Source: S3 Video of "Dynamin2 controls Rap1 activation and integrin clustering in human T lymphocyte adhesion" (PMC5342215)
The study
The authors block or knock down the large GTPase dynamin2 in human lymphocytes and test integrin-dependent adhesion, migration and the signalling linked to them.

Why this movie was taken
It belongs to the tests of T cell motility on flat surfaces coated with an integrin ligand. Primary human resting CD4+ T cells lie in HBSS in a channel slide coated with ICAM-1-Fc. Four panels: left column DMSO (solvent control), right column 80 µM dynasore (small-molecule inhibitor of dynamin2 GTPase activity); top row unstimulated, bottom row 1 µg/ml of the chemokine CXCL12, added uniformly, so with no imposed gradient. Each panel has a corner inset at higher magnification. Phase contrast, 10x objective, 37°C; no fluorescent marker, so grey levels are optical contrast only. One image every 15 s for 30 min; the printed clock is in min:s. Scale bars 100 µm (main panels) and 50 µm (insets).

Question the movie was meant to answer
How do the shape and movement of T cells on ICAM-1 compare with and without CXCL12, and with and without dynasore?

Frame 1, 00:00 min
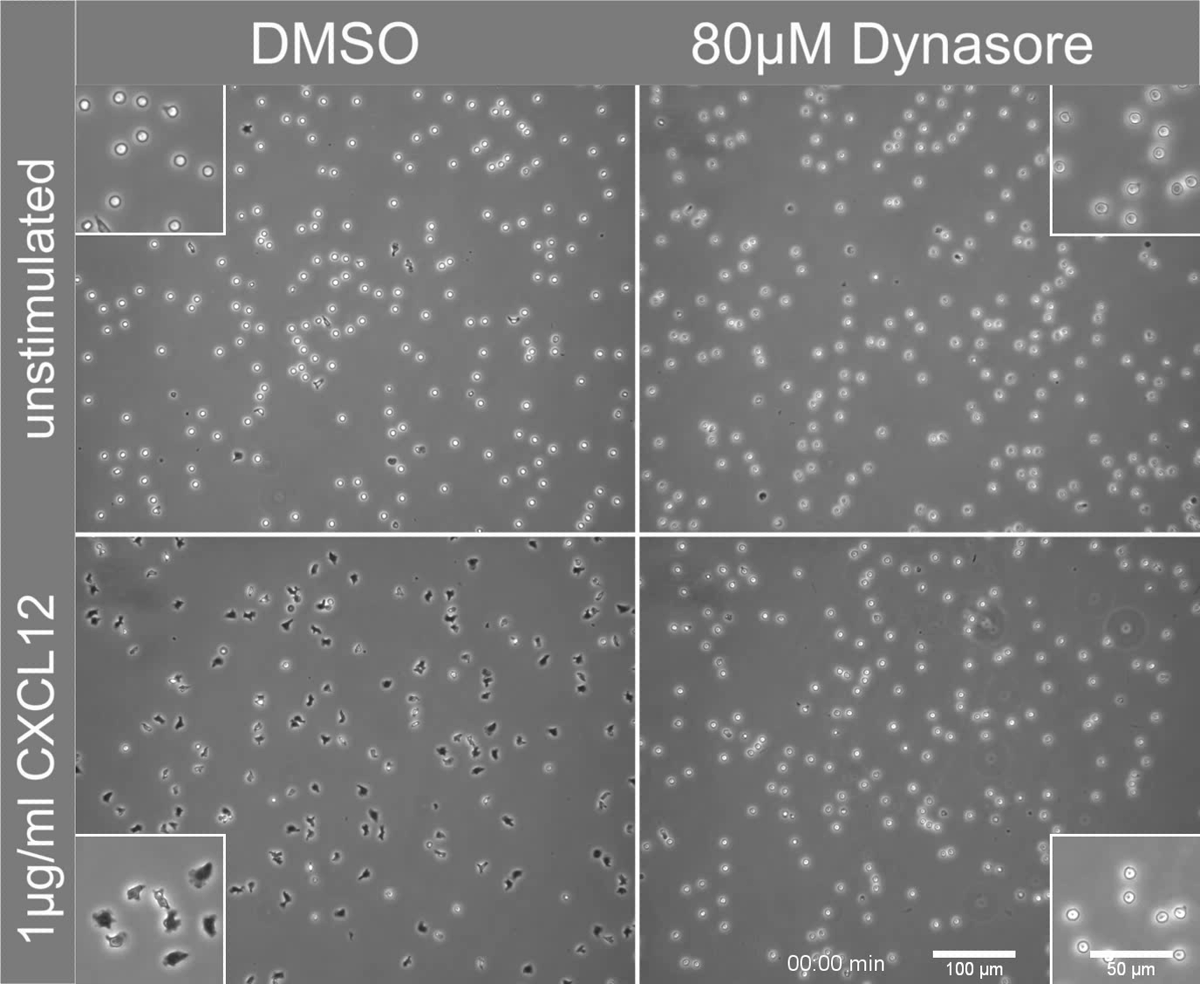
Resting CD4+ T cells carry the integrin LFA-1 (αLβ2) mostly in a low-affinity state, so they grip ICAM-1 poorly and stay spherical. From other work, CXCL12 binding to CXCR4 activates Gi signalling and Rap1, with talin and kindlin-3 switching LFA-1 to its adhesive forms while Rac-driven actin polymerisation pushes out a leading edge and myosin II contracts the rear. Uniform chemokine should therefore trigger spreading and undirected crawling. The experiment asks whether this response needs dynamin2, which cuts endocytic vesicles from the membrane and also interacts with actin regulators.

The CXCL12-treated control cells have already responded at clock zero: most are flattened, phase-dark and irregular or elongated, so the chemokine must have acted before recording began. Without it, control cells are nearly all round and phase-bright, with only a few spread, perhaps previously activated cells. With dynasore, cells remain round whether or not CXCL12 is present, which suggests that the drug blocks the shape change that chemokine normally drives. Dynasore also has dynamin-independent effects, including on cholesterol and membrane ruffling, so the target is not settled by this panel. A single frame cannot show whether round cells are attached or merely resting on the ligand, nor which spread cells are crawling.

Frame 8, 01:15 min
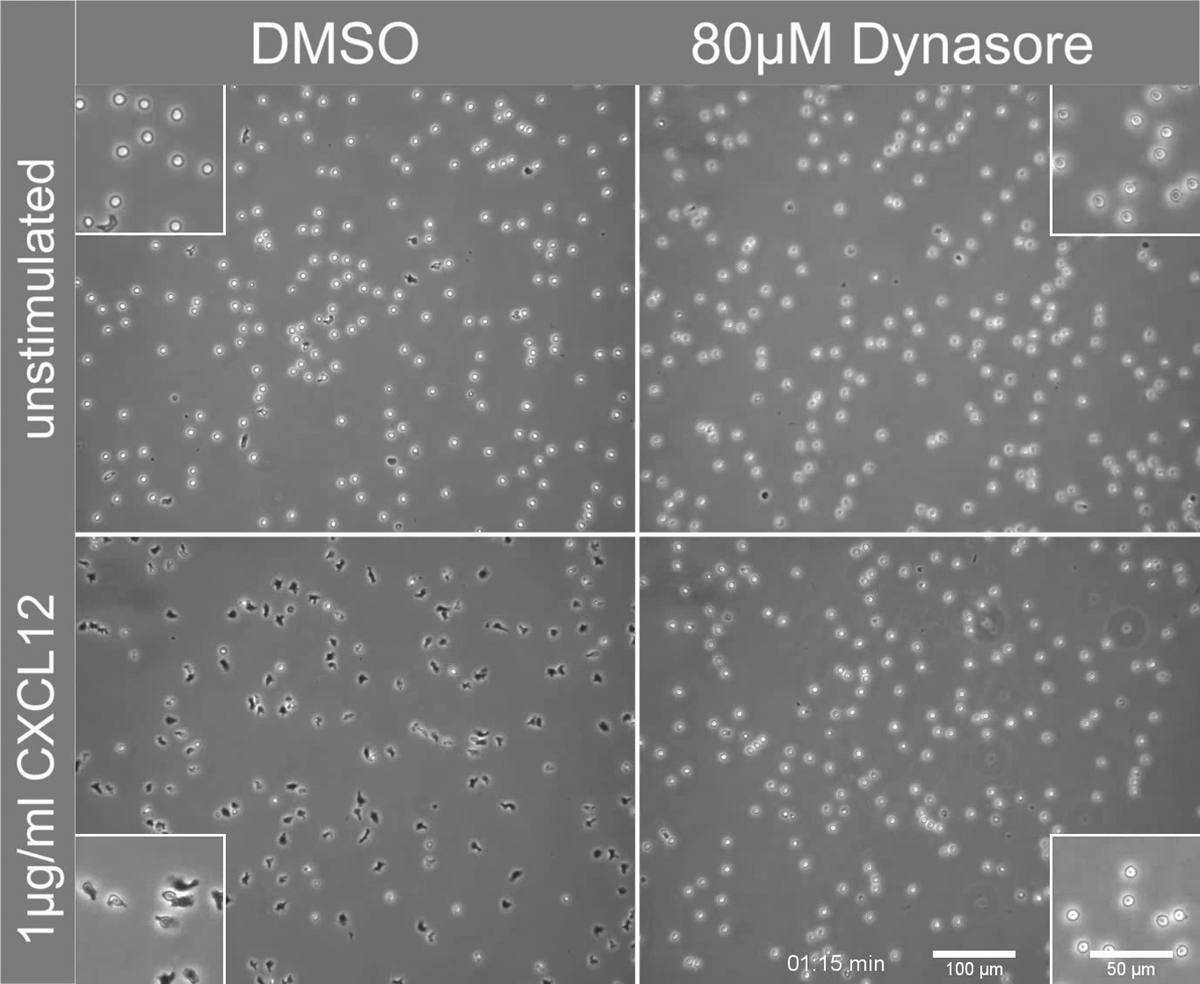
CXCL12-treated control cells are crawling, not just spreading. Over 75 s most change outline from one image to the next, extending new fronts and drawing in other edges. Many shift by around a body length, on the order of 10 µm, with no shared direction, as expected for uniform chemokine. This probably reflects LFA-1 bonds forming under an actin-driven front and releasing toward the rear as myosin II contracts. A few cells stay round despite CXCL12, so the response varies between cells.

Unstimulated control cells mostly stay round and nearly in place, but a few irregular ones elongate and move, and at least one round cell appears to spread. Some cells can therefore polarise on ICAM-1 without added chemokine, so prior activation is not the only explanation.

Dynasore-treated cells stay round and almost stationary even with CXCL12, which extends the block from shape to locomotion. Small shifts of round cells look like passive wobble, so their stillness does not demonstrate firm adhesion.

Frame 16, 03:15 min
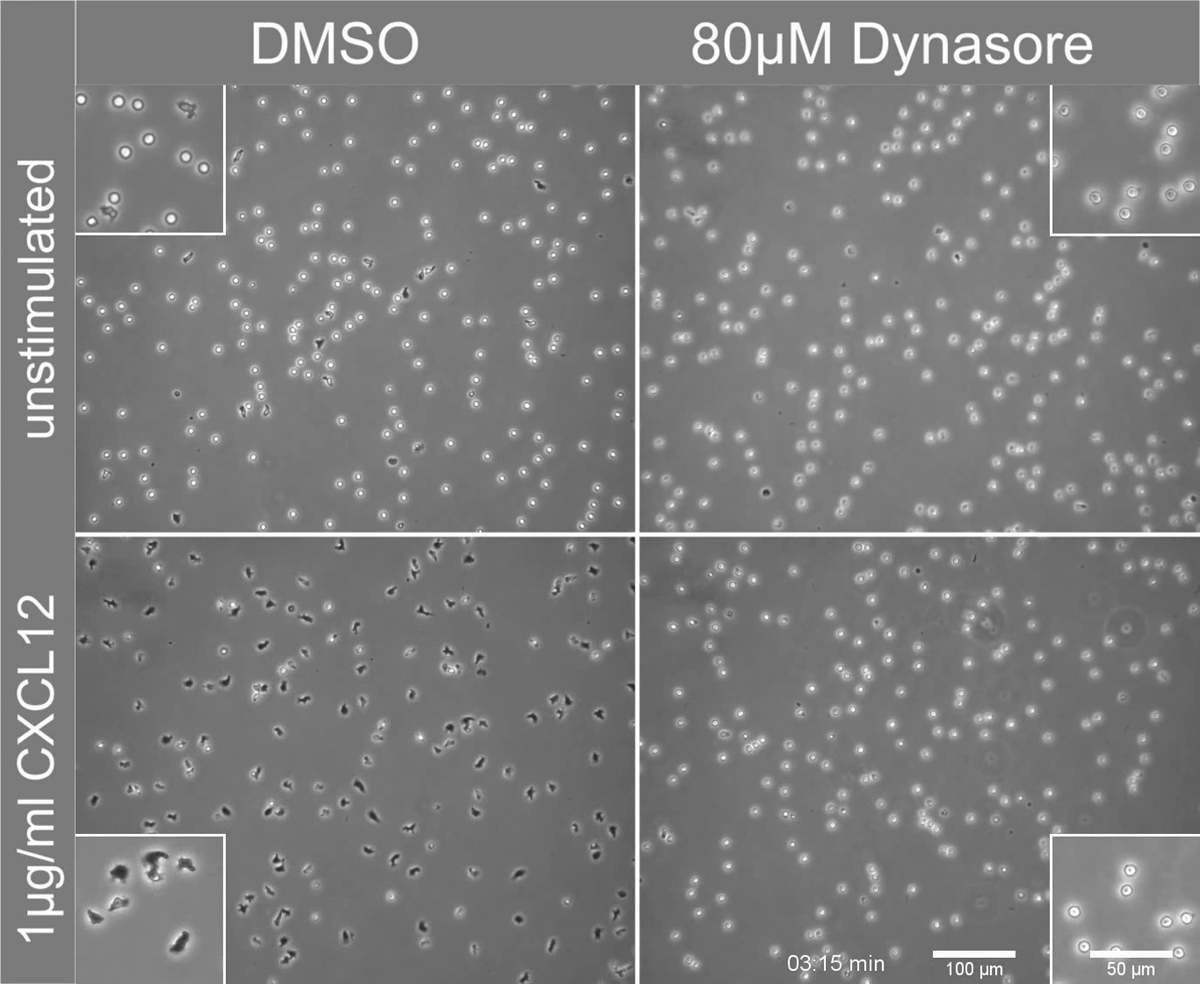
CXCL12-treated control cells keep crawling rather than settling into a fixed spread shape. Over two minutes the population is rearranged with no common direction, and individual cells switch between compact and elongated outlines within 15 to 30 s. Such rapid remodelling fits short-lived LFA-1 adhesions that are continually made and released. At least one round cell stays within a few micrometres of its place, so non-response can persist in chemokine.

Without CXCL12, a control cell switches itself into the motile state. In the inset, a cell that is round at 01:15 puts out a small protrusion at 01:45, is flattened and irregular by 02:15 and then keeps remodelling. Two other motile cells that can be followed move about 25 and 35 µm, or roughly 12 to 18 µm/min, fast for T cells on ICAM-1, where activated human T cells averaged 5–6 µm/min in one study (PMC3428288). CXCL12 therefore probably recruits many more cells into a state that some can enter alone.

Dynasore-treated cells keep essentially the same positions and round shapes. Even the rare dark or irregular ones stay put, though they may be damaged cells. CXCL12 shows no delayed effect so far.

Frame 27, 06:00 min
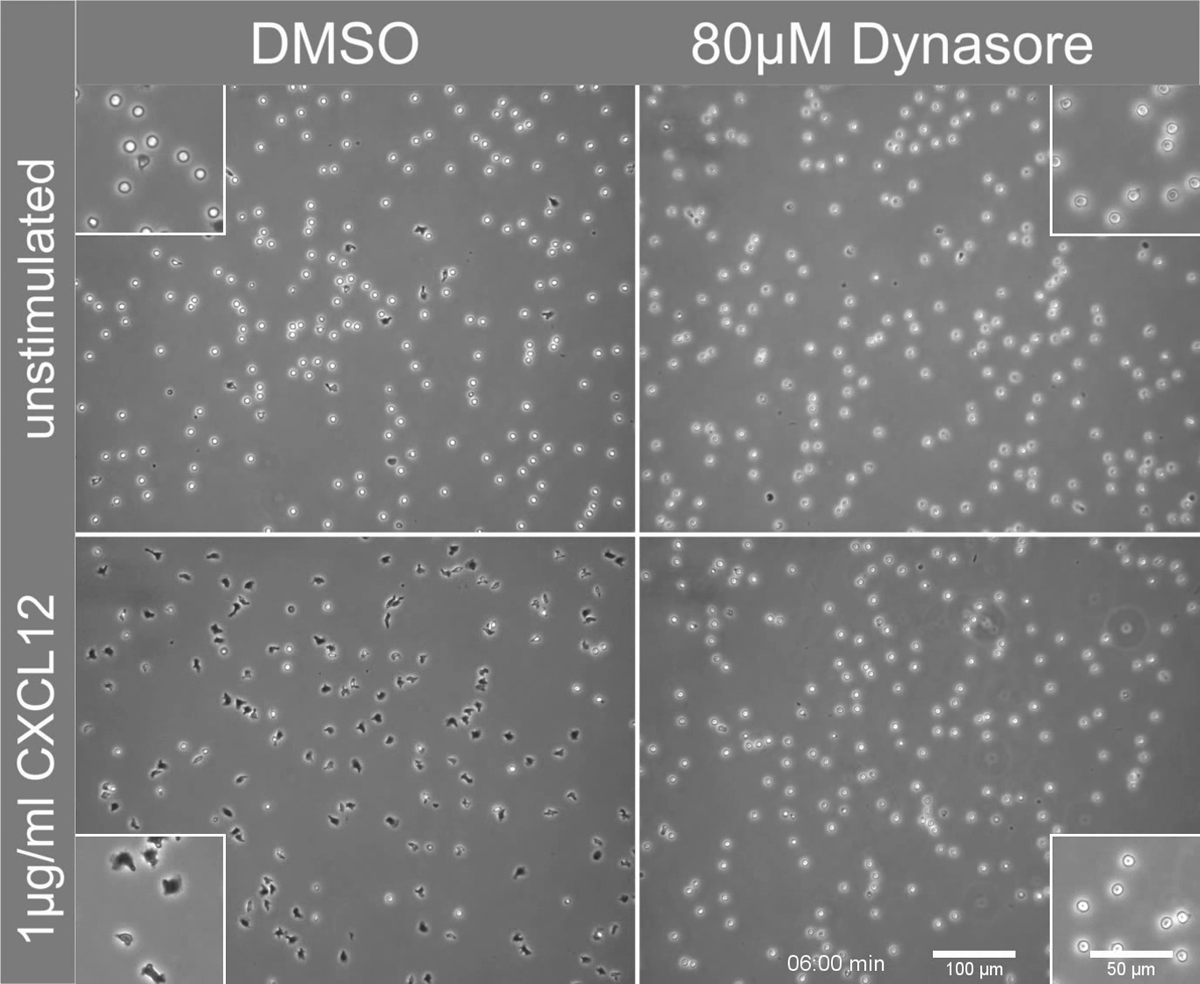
Without CXCL12 the split persists: a few control cells keep travelling while most stay round. The motile state can also lapse and recover quickly. In the inset, a crawler contracts into a phase-bright ball at 03:45, is extending again by 04:00 and is spread and moving among round neighbours by 04:15, probably as adhesion and actin protrusion briefly fail and re-form.

With CXCL12, control cells make brief contacts, then move on. In the magnified area, several crowd together between about 03:45 and 05:00, then separate by 06:00, and short rows elsewhere form and break up. LFA-1 could also bind ICAM-1 on a neighbour, but chance collisions would look the same. Either way, these contacts do not stop the crawling or build stable aggregates.

Round cells wander without changing shape, by about 2 µm in a minute and 4–5 µm in five, and equally in control and dynasore panels. Steps in all directions that grow with the square root of time are what thermal motion gives a cell-sized sphere resting near a wall, so most round cells are probably not bound to ICAM-1 at all. CXCL12 still evokes no crawling under dynasore, so a delay of several minutes now looks less likely than a persistent block.

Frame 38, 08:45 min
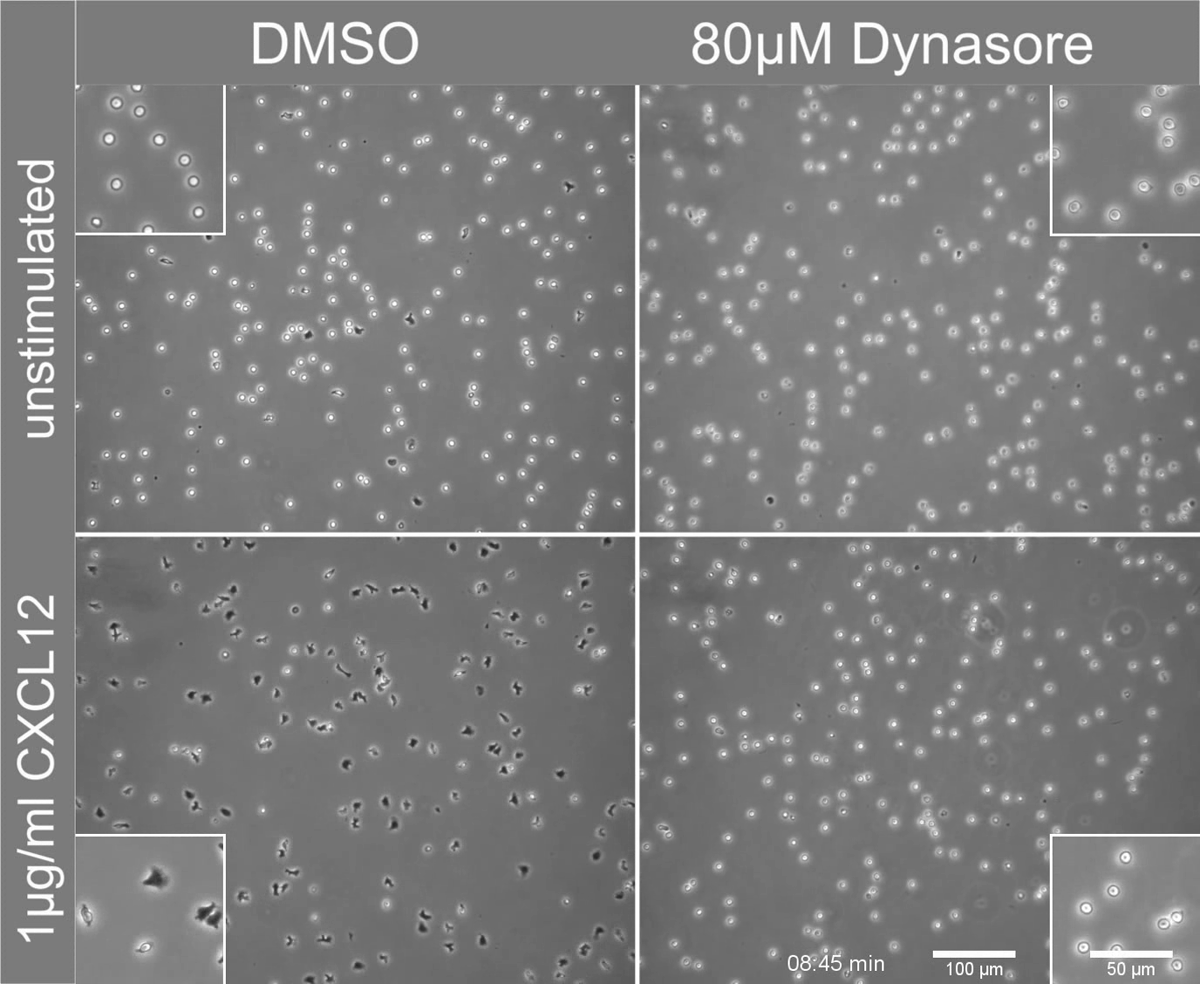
CXCL12-treated control cells are still crawling nearly nine minutes into the recording, so uniform chemokine sustains motility rather than causing one burst of spreading. In the inset, a broadly spread cell advances about 20 µm from 07:00 to 08:45 while its lobes keep changing. Adhesion probably turns over quickly enough to let even this large contact area move. Smaller cells beside it stay phase-bright yet elongated, so polarity does not need full flattening. One such polarised cell elsewhere draws up into a compact bright body at 08:15 and lengthens again by 08:45, which suggests that cortical tension briefly wins when adhesions release. Crowding remains temporary: earlier rows break up, and another forms by 08:45.

Without CXCL12, the crawler in the control inset leaves the magnified area. Round cells left behind shift by up to roughly 10 µm without polarising. Because round dynasore-treated cells, which have no crawlers among them, wander just as much, random thermal motion of unbound cells explains this better than pushing.

Dynasore-treated cells remain round in both conditions, with only small drifts. The block persists, but these images cannot tell whether LFA-1 activation, actin protrusion or general cell fitness is limiting.

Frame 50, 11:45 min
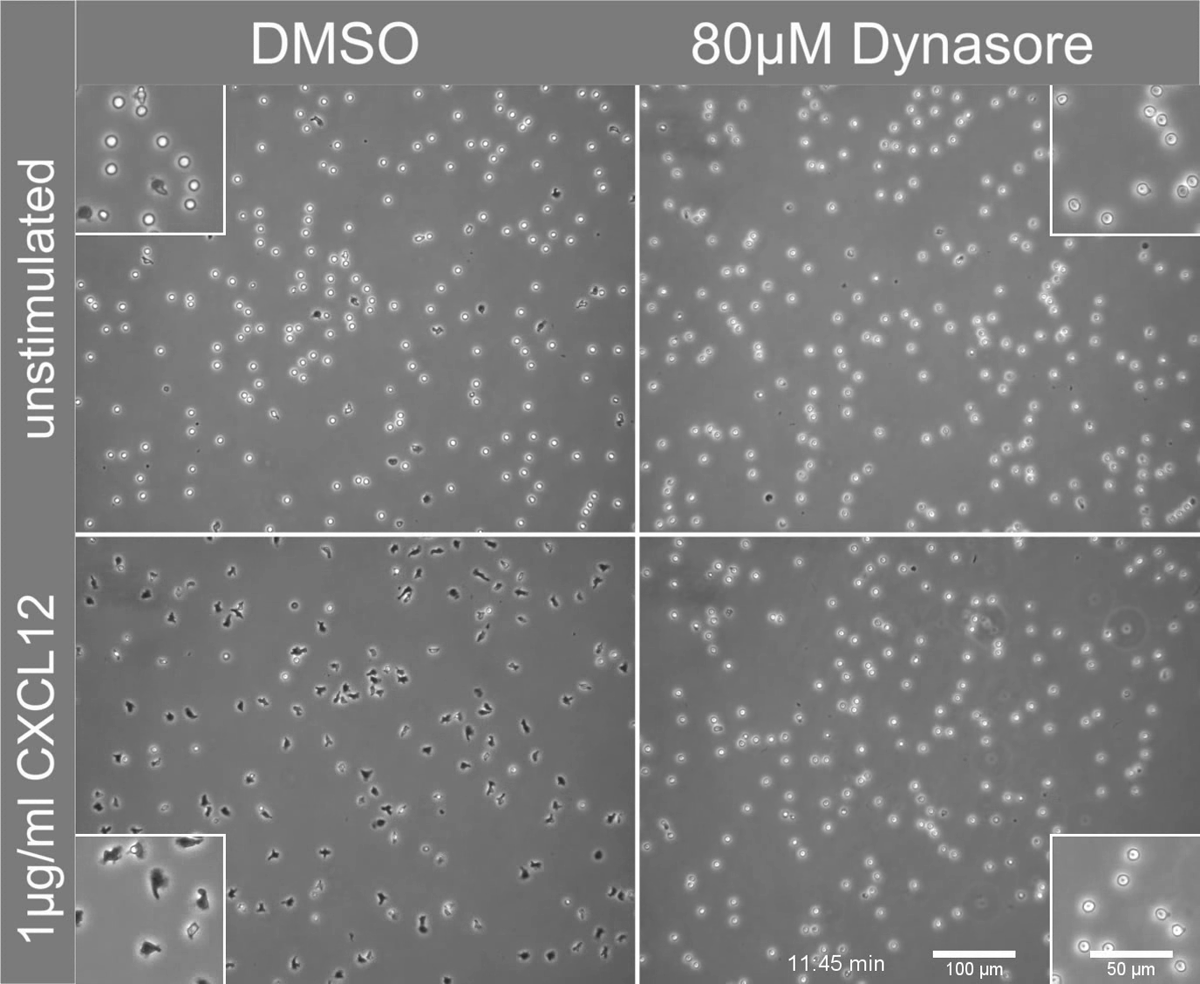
CXCL12-treated control cells still crawl at nearly 12 min, with no sign of exhaustion or of a shared direction. The row seen at 08:45 breaks up within about a minute, and several cells crawl into the magnified area. Near the middle of the field, a loose group persists throughout while its members keep changing shape and position. The cells probably keep turning over their substrate adhesions while touching neighbours. Contact through LFA-1 and ICAM-1 could prolong the group, but so could chance re-encounters at this density. At least one round cell stays close to its place.

Without CXCL12, one irregular control cell enters the inset at about 09:45 and advances roughly 15–20 µm between 10:15 and 11:45. Well away from it, a cell at the inset's edge that is round at 10:15 is elongated by 10:45 and keeps extending processes. This second cell polarises without touching the crawler, so its switch is probably its own rather than a response to contact. The round cells nearest the crawler stay round.

Dynasore-treated cells stay round, with or without CXCL12, and mostly wander less than a body length. The block shows no recovery.

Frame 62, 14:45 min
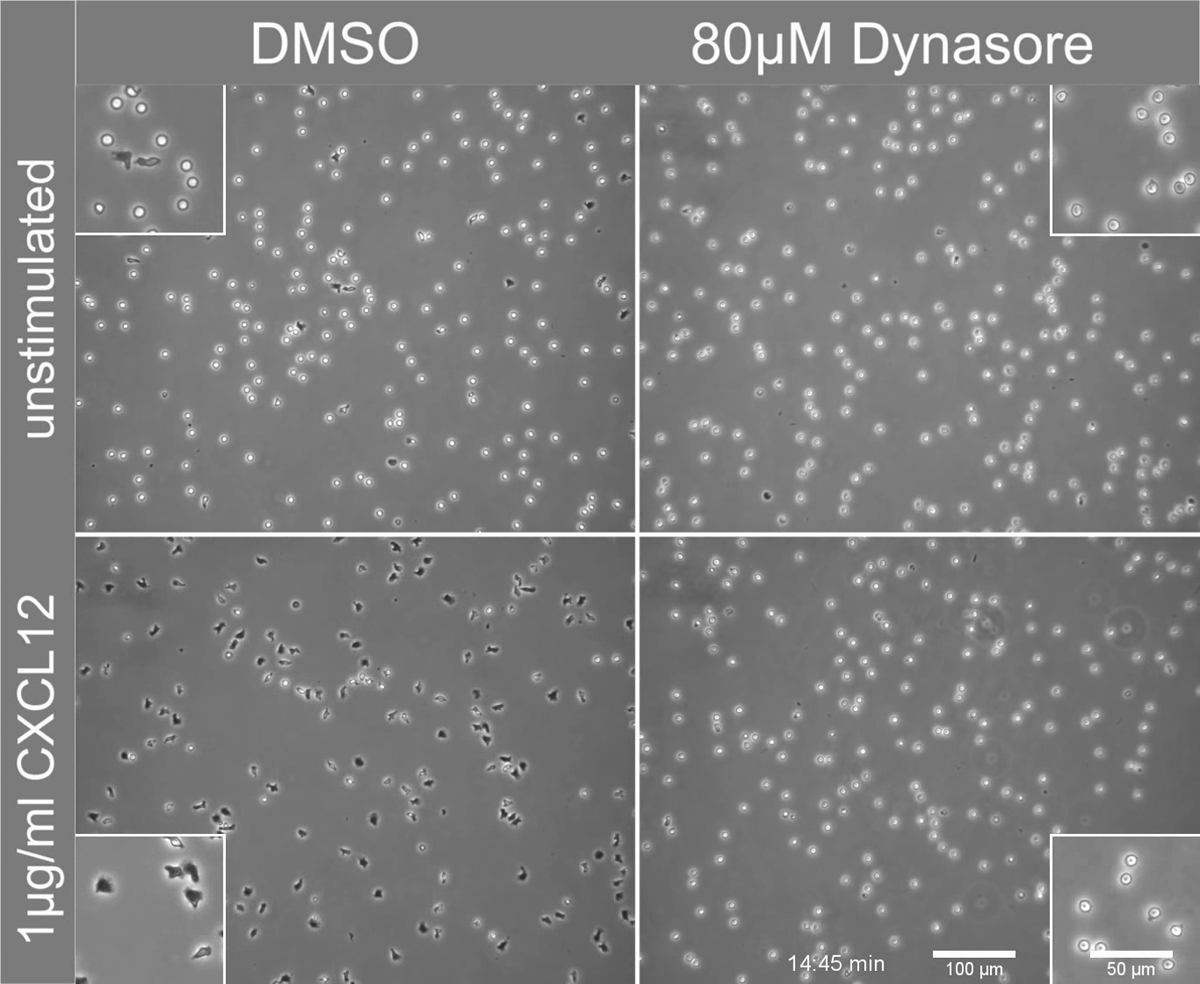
CXCL12-treated control cells can tighten their contacts and then loosen them again without ceasing to crawl. The loose group near the middle of the field draws into a compact cluster by about 13:15, stays crowded until 14:15, and is more open by 14:45. Phase-bright outlines appear within it, so some members are probably rounding up or climbing over neighbours, with fewer or weaker bonds to the substrate. LFA-1 binding between cells could hold such a cluster briefly, but crowding alone could too. Elsewhere, cells keep exchanging places, and the magnified area turns over most of its occupants.

Without CXCL12, one of the inset's round control cells joins the motile minority. It is round at 11:45, puts out a protrusion at 12:15, is irregular by 13:15 and spread by 13:45. It then meets the established crawler, and both lie stretched out together by 14:45. It polarised when still about 30 µm from the crawler, so contact did not trigger it; a spontaneous rise in LFA-1 binding or actin polarity is a likelier cause. Most neighbours stay round.

Dynasore-treated cells remain round, with random shifts of only a few micrometres. Halfway through the recording, CXCL12 has still not overcome the block.

